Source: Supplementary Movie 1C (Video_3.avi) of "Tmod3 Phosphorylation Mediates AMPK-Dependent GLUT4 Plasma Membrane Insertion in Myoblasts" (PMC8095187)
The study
The authors use cultured L6 rat myoblasts to ask whether tropomodulin 3 (Tmod3), a protein that caps the pointed ends of actin filaments, has a part in how cells respond to activation of the energy sensor AMPK. They reduce Tmod3 with shRNA, activate AMPK with the drug AICAR, and follow actin and the glucose transporter GLUT4.

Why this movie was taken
It is one of a set of four, control or Tmod3-knockdown cells, each with or without 2 mM AICAR. This one, labelled shTmod3-Control, is a knockdown cell after serum starvation, at the basal state with no AICAR. The cell expresses Lifeact-tdTomato (shown in grey), which labels F-actin. TIRF microscopy shows only about the lowest 200 nm of the cell, next to the coverslip. Single panel, one frame every 15 s for 30 min (121 frames). Scale bar 10 µm. The white square marks a representative measuring region at the cell periphery, fixed in place.

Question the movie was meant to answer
How does F-actin near the coverslip, at the cell periphery and in the ventral region, behave over 30 min in a Tmod3-knockdown cell without AICAR?

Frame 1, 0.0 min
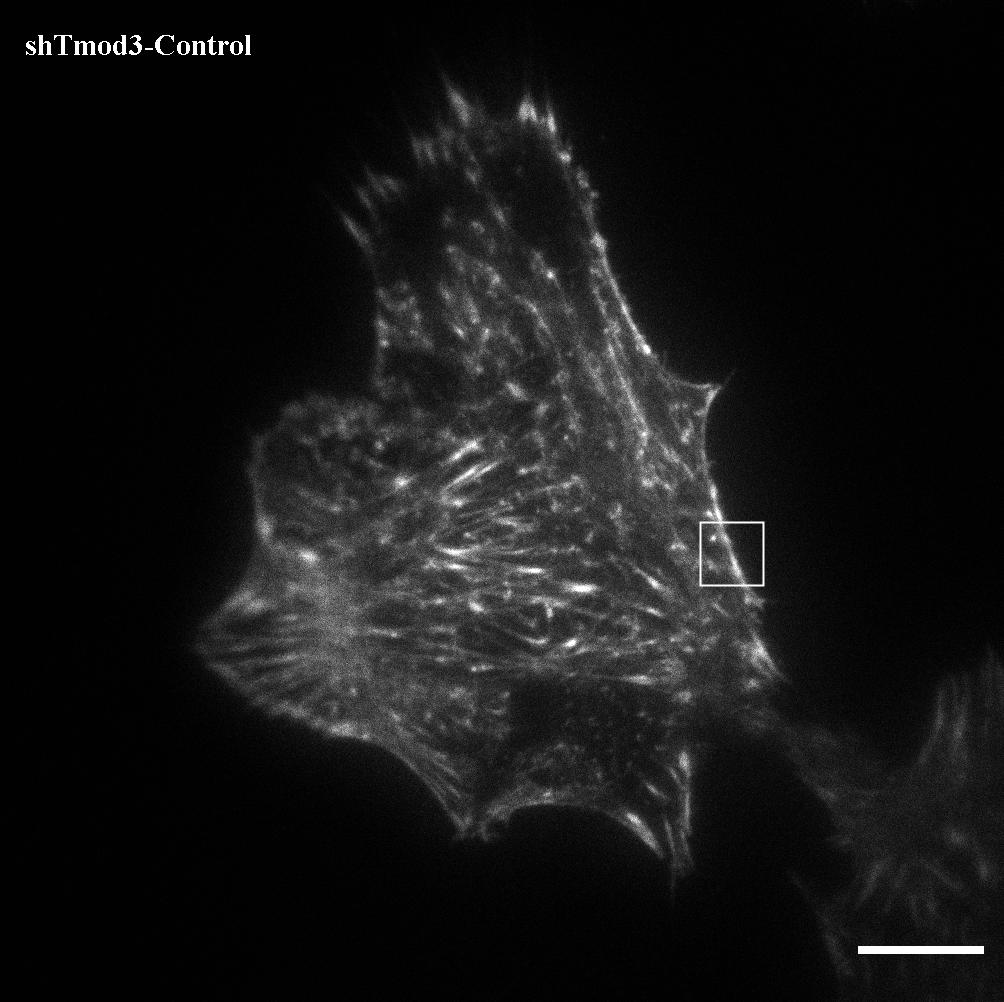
This L6 myoblast holds itself against the coverslip with an actomyosin cortex and ventral stress fibres, which pull on adhesions while their filaments continually gain and lose subunits. Tmod3 normally caps the pointed ends, slowing subunit exchange there, particularly on tropomyosin-coated filaments. Knockdown should leave more of those ends free, though residual Tmod3 or other isoforms may still cap some. In muscle cells and adipocytes, cortical actin remodelling helps bring GLUT4 vesicles to the plasma membrane, so the study asks whether AMPK works partly through Tmod3. With no AICAR here, the movie sets the basal behaviour of the depleted cell.

Despite the knockdown, the starved cell still has organised F-actin. Lifeact marks many short, roughly parallel bundles across the ventral centre, mixed with puncta that could be small adhesion-linked, endocytic or podosome-like actin patches. Smooth, inward-curved edges carry continuous bundles strung between pointed corners, as expected of a cortex under tension between adhesions; the measured region lies over one of these. Tapered spikes at one end are probably bundles ending at adhesions or retraction fibres. The dim ventral patches either hold little actin or lie above the TIRF field. A single frame cannot show turnover, or whether knockdown has altered the actin.

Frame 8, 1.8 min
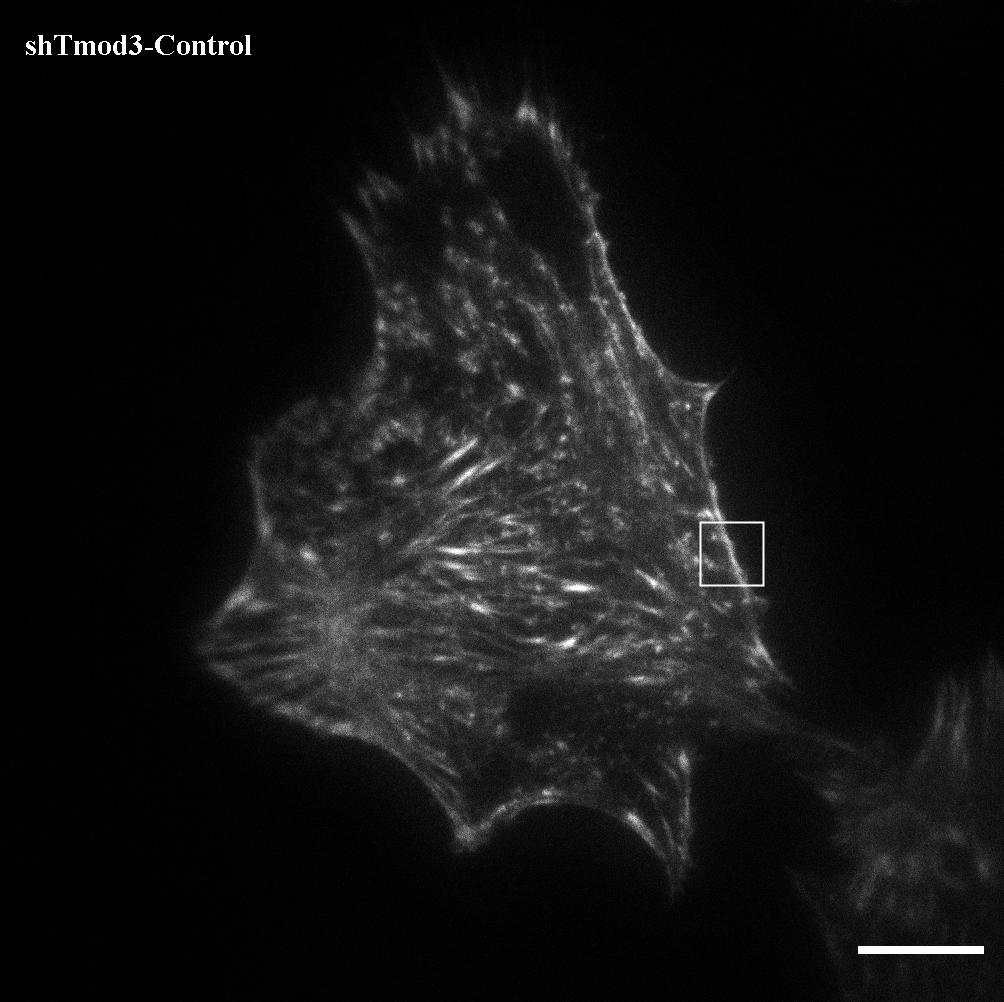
The knockdown cell keeps its tension-bearing actin in place while it rebuilds the finer actin around it. The thick ventral bundles hold their position and orientation for nearly two minutes, as expected if crosslinkers, myosin and adhesions stabilise them even as subunits exchange; Lifeact cannot show that exchange in a steady bundle. Between them, puncta and short curved filaments appear, shift and vanish between frames, and a looped structure in the ventral centre is gone by about 1 min. That speed fits branched, probably Arp2/3-built patches turning over, though some may simply move out of the TIRF layer.

In the measured region, the edge bundle persists with no clear advance or retreat, so cortical tension and anchorage look balanced. Beside it, a broad, dim sheet that reaches this cell's corner narrows to a few straight fibres. The sheet is continuous with the neighbouring cell and shares its weak Lifeact signal, so it is probably the neighbour's process drawing back, with the fibres as its last tensed strands. The slight overall dimming could be bleaching, so it need not mean F-actin loss.

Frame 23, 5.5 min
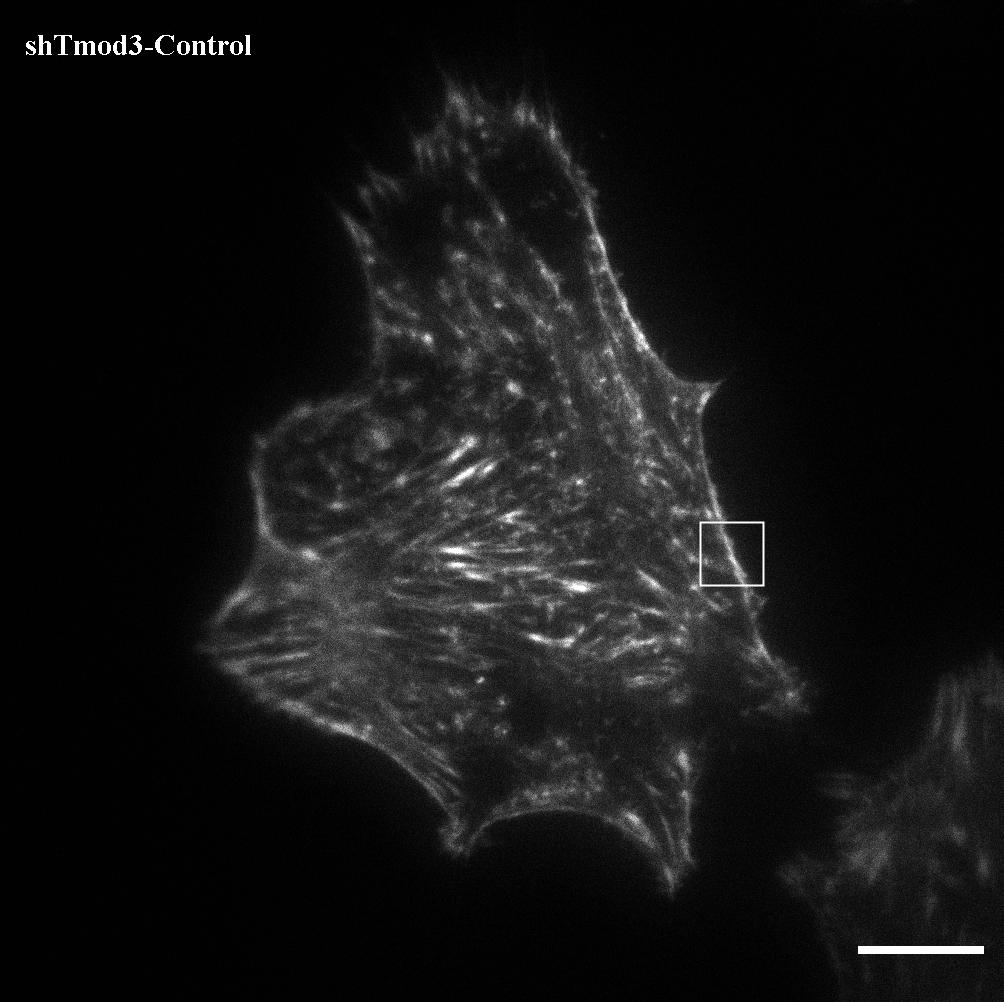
The knockdown cell loses a link with its neighbour and begins to spread at the corner beside it, while keeping most of its contractile scaffold. The linking fibres fade at about 2.5–4 min, leaving only very faint threads. They are as dim as the neighbour and appear to continue beneath this cell's brighter margin, so more probably the neighbour withdrew its own process, though fibres may also have risen out of the TIRF layer. This cell's corner does not retract. It puts out a ragged actin tuft from about 3.5 min and by 5.5 min is broader and roughly 1 µm farther out. Branched actin probably builds these small ruffles, perhaps helped by release from contact with the neighbour.

On the opposite side, the rounded lobe trades a diffuse margin for a smooth, continuous actin rim, clearest by 5.0–5.5 min, as cortical filaments probably align and bundle under tension or settle closer to the coverslip. The thick central bundles and the measured edge bundle stay in place, so remodelling is local. Without the control cell, none of this can be assigned to Tmod3 loss.

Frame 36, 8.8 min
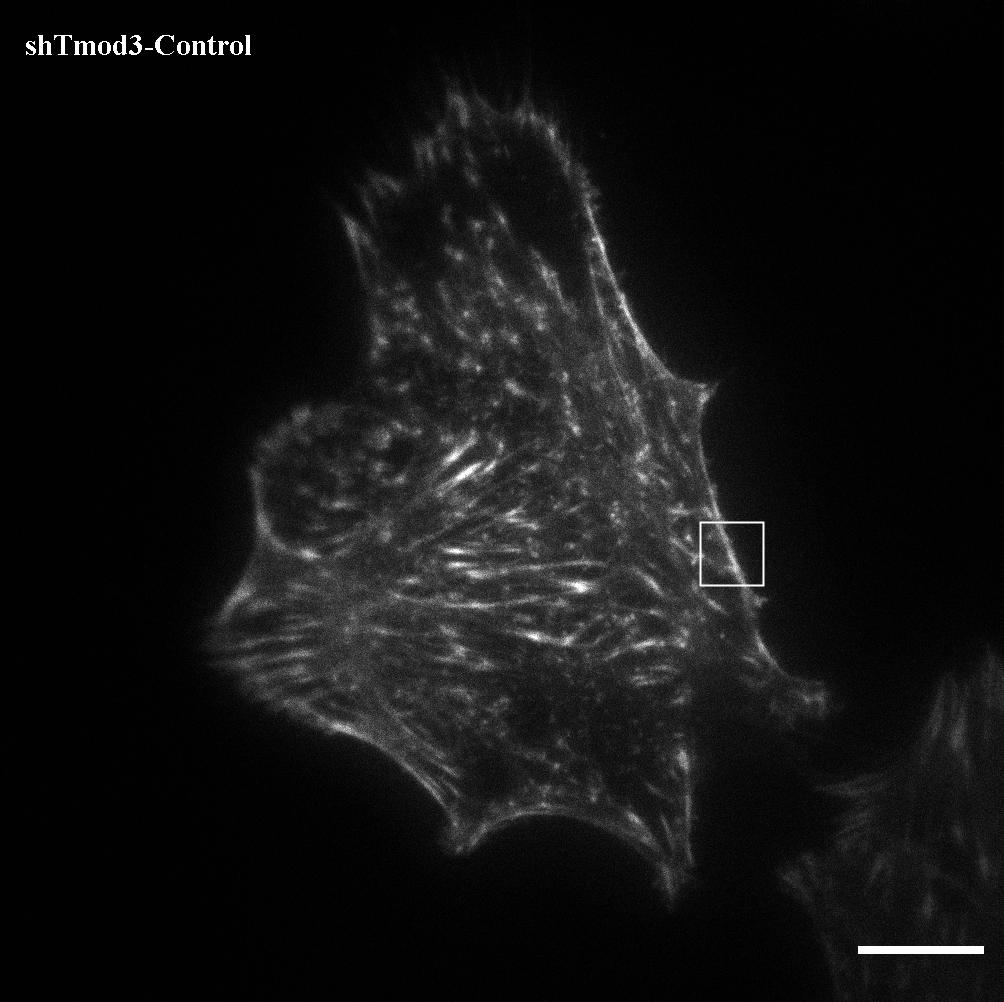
The knockdown cell is joining its ventral actin into longer bundles and pushing its freed corner out farther. Across the centre, short bright segments become linked by thin, straight fibres from about 7 min, and by 8.8 min several run nearly continuously. Filaments are probably being added, aligned by myosin and crosslinked between existing segments, although fibres settling into the TIRF layer would look similar. The brightest segments barely move, so their anchorage holds while the links mature.

The freed corner advances another 1.5–2 µm toward the neighbour, with an actin-rich tip from about 7 min. Probably, Arp2/3-driven assembly there outpaces retraction; only very faint threads cross the remaining gap, with no broad contact. The lobe's rim, noted earlier as strengthening, did not last along its upper side, where it breaks into a diffuse, patchy margin, while its outer flank stays smooth. The measured edge bundle again keeps its position, so the basal periphery there remains stable despite turnover nearby.

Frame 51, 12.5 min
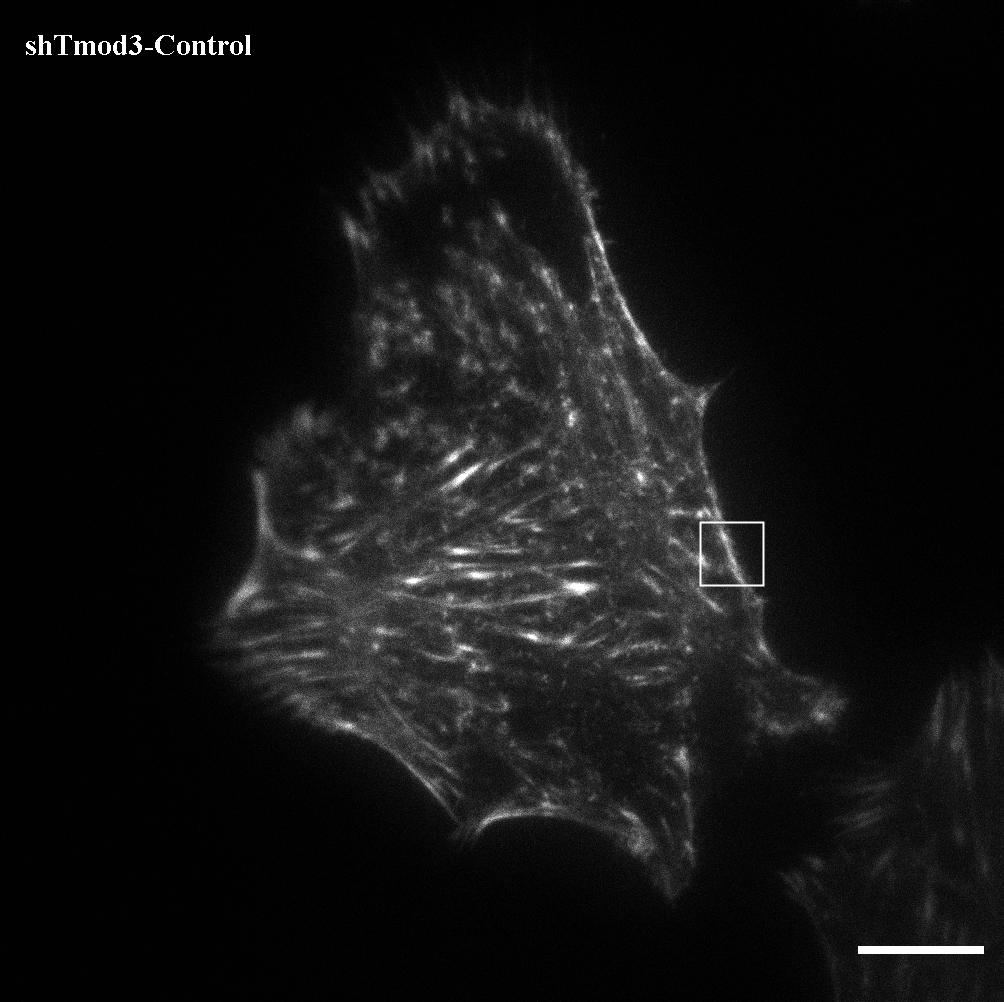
The knockdown cell goes on reinforcing its ventral bundles while it spreads on one side and begins to draw in on the other. In the centre, the end of one bundle nearest the pointed end beside the lobe brightens from about 9.5 min to a peak at about 10.8 min and stays bright, while the older bright segments barely move. F-actin probably accumulates there as an adhesion matures under myosin pull, which would fit the linking of segments seen earlier, though that end may simply sit closer to the coverslip.

The freed corner advances another 1 µm and broadens into a foot with a patchy actin rim. This looks more like a small lamellipodium than a tensed process. Opposite it, the margin of the pointed end recedes by about 1 µm between its radiating bundles, and the bottom corner nearest that end also shortens by about 1 µm; the other bottom corner frays but keeps its length. Adhesions on that side are probably slipping or disassembling. The lobe's upper margin stays diffuse while its flank remains bundled. The measured edge bundle holds its position, so peripheral F-actin there shows no sustained basal remodelling so far.

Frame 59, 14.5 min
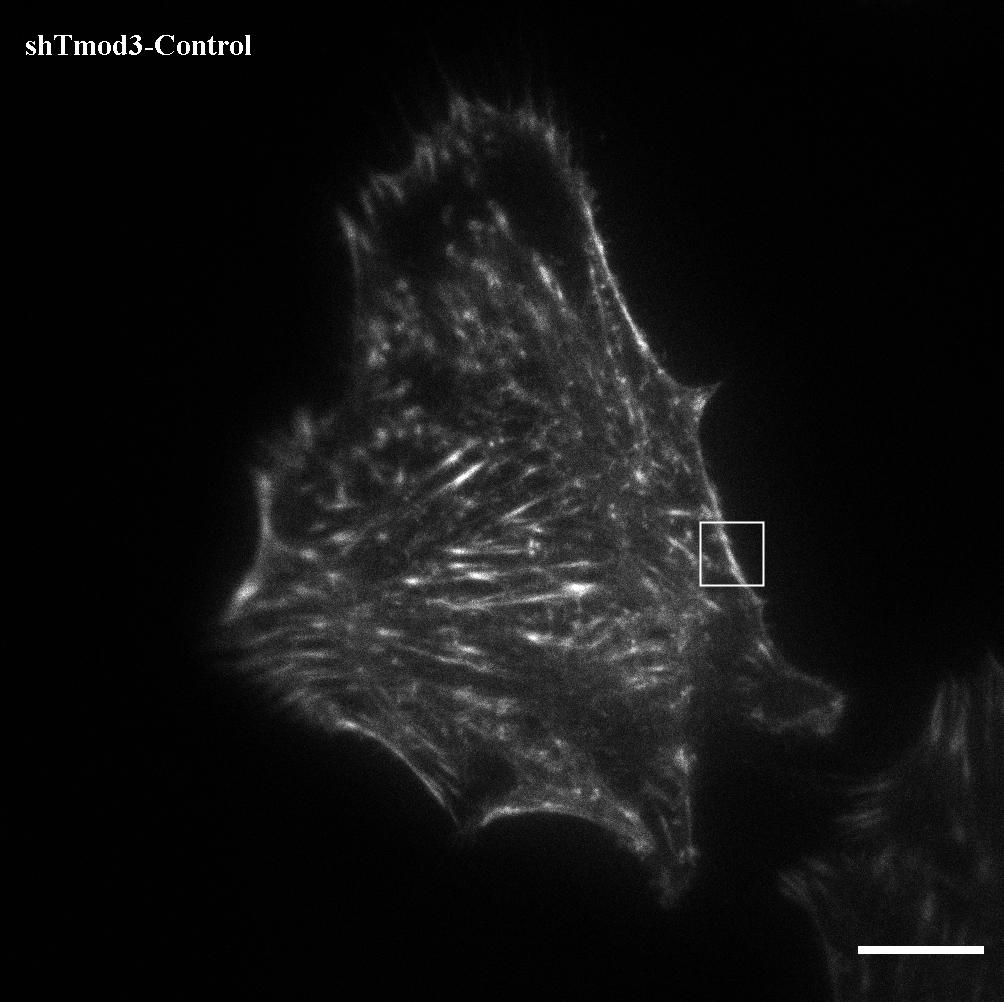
The knockdown cell adds a diffuse haze of F-actin beneath its established bundles, which themselves hardly move. Below the central bundles, a ventral zone that was dark with fine puncta fills with Lifeact haze and brightens by about two-thirds, mainly at 14.0–14.5 min, also around the short bundles nearer the measured edge. The lobe and the neighbour do not brighten, so a focus change across the whole field is unlikely. This could be new branched actin on the ventral membrane, or that part of the cortex settling into the TIRF layer; the softness and quick onset make the second explanation hard to exclude.

Toward the pointed end beside the lobe, curled filaments give way to straighter fibres by about 13.8 min, extending the alignment seen earlier and probably reflecting myosin pull on the network. The margin of that end recedes by a further 0.5 µm. The bundle end that brightened at about 10.8 min keeps its place but begins to dim, so its anchorage outlasts its peak of actin.

The freed foot stops advancing, and its patchy tip becomes a thinner, smoother rim, so protrusion and retraction probably now balance. The lobe's diffuse upper margin recedes into short streaks. The measured edge bundle stays in place.

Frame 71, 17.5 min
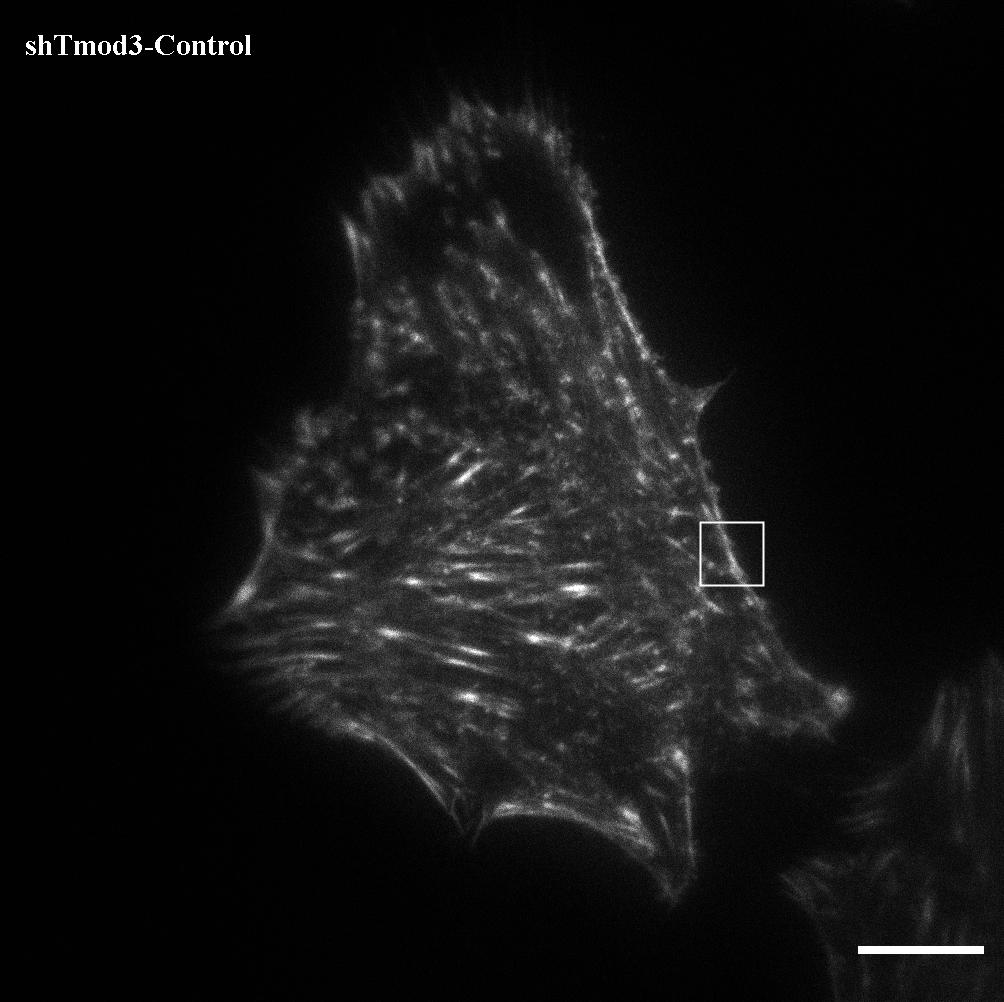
The knockdown cell concentrates its lower ventral F-actin into a few short bundles while the haze between them clears. Two or three segments below the centre sharpen and brighten from about 15.5–16 min and then stay put, which fits filaments being gathered and crosslinked at anchored, probably adhesion-linked sites. The surrounding zone is mostly dark again by about 16.5–17.5 min, so the earlier haze was not a lasting mesh: it either disassembled or left the TIRF layer. Several thin links between the central segments also fade while the bright segments remain, so those links were less stable than I suggested at 8.8 min.

The freed foot gains a bright tip by about 16 min and becomes a wedge with more actin inside, and the flank between it and the measured region bows outward by 1–1.5 µm. A new adhesion at the tip, with the edge filling out behind it, is a plausible explanation. Meanwhile the opposite pointed end draws in by about 1 µm, leaving its radiating bundles as separate spikes, so the cell gains ground on one side as it loses it on the other. The bottom corner nearest the foot sharpens from a ragged tuft. The measured edge bundle still holds its position, so the change in outline stops short of it.

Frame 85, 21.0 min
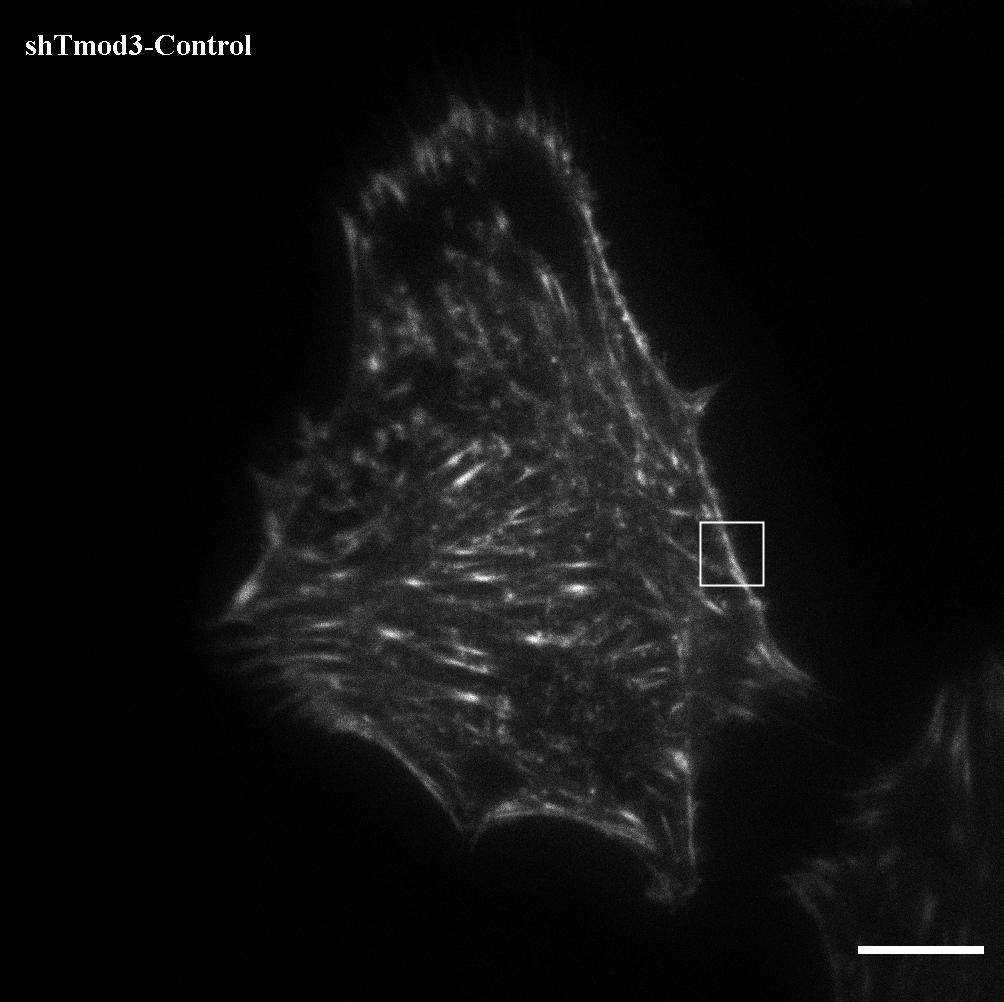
The knockdown cell pulls its freed corner back, turning a spread foot into a tensed, tapered one. The bright tip is lost by about 18.8 min, the patchy lower rim fades, and by 21.0 min the corner has withdrawn roughly 3 µm, leaving faint threads toward the neighbour that are probably retraction fibres. Adhesions at the tip probably released or slid inward under myosin pull while branched-actin assembly declined. The tip adhesion I suggested at 17.5 min, if there was one, was therefore not durable.

As the corner narrows, its actin gathers into bundles continuous with the edge below the measured region. Farther along this flank, puncta give way to thin fibres running parallel to the edge, consistent with filaments aligning under tension, though changing distance from the coverslip could contribute. The adjacent bottom corner reverts to a blunt, ragged tuft.

The measured edge bundle stays continuous with at most a slight shift, and the bright central segments hold their positions, so both remain anchored while the nearby corner retracts.

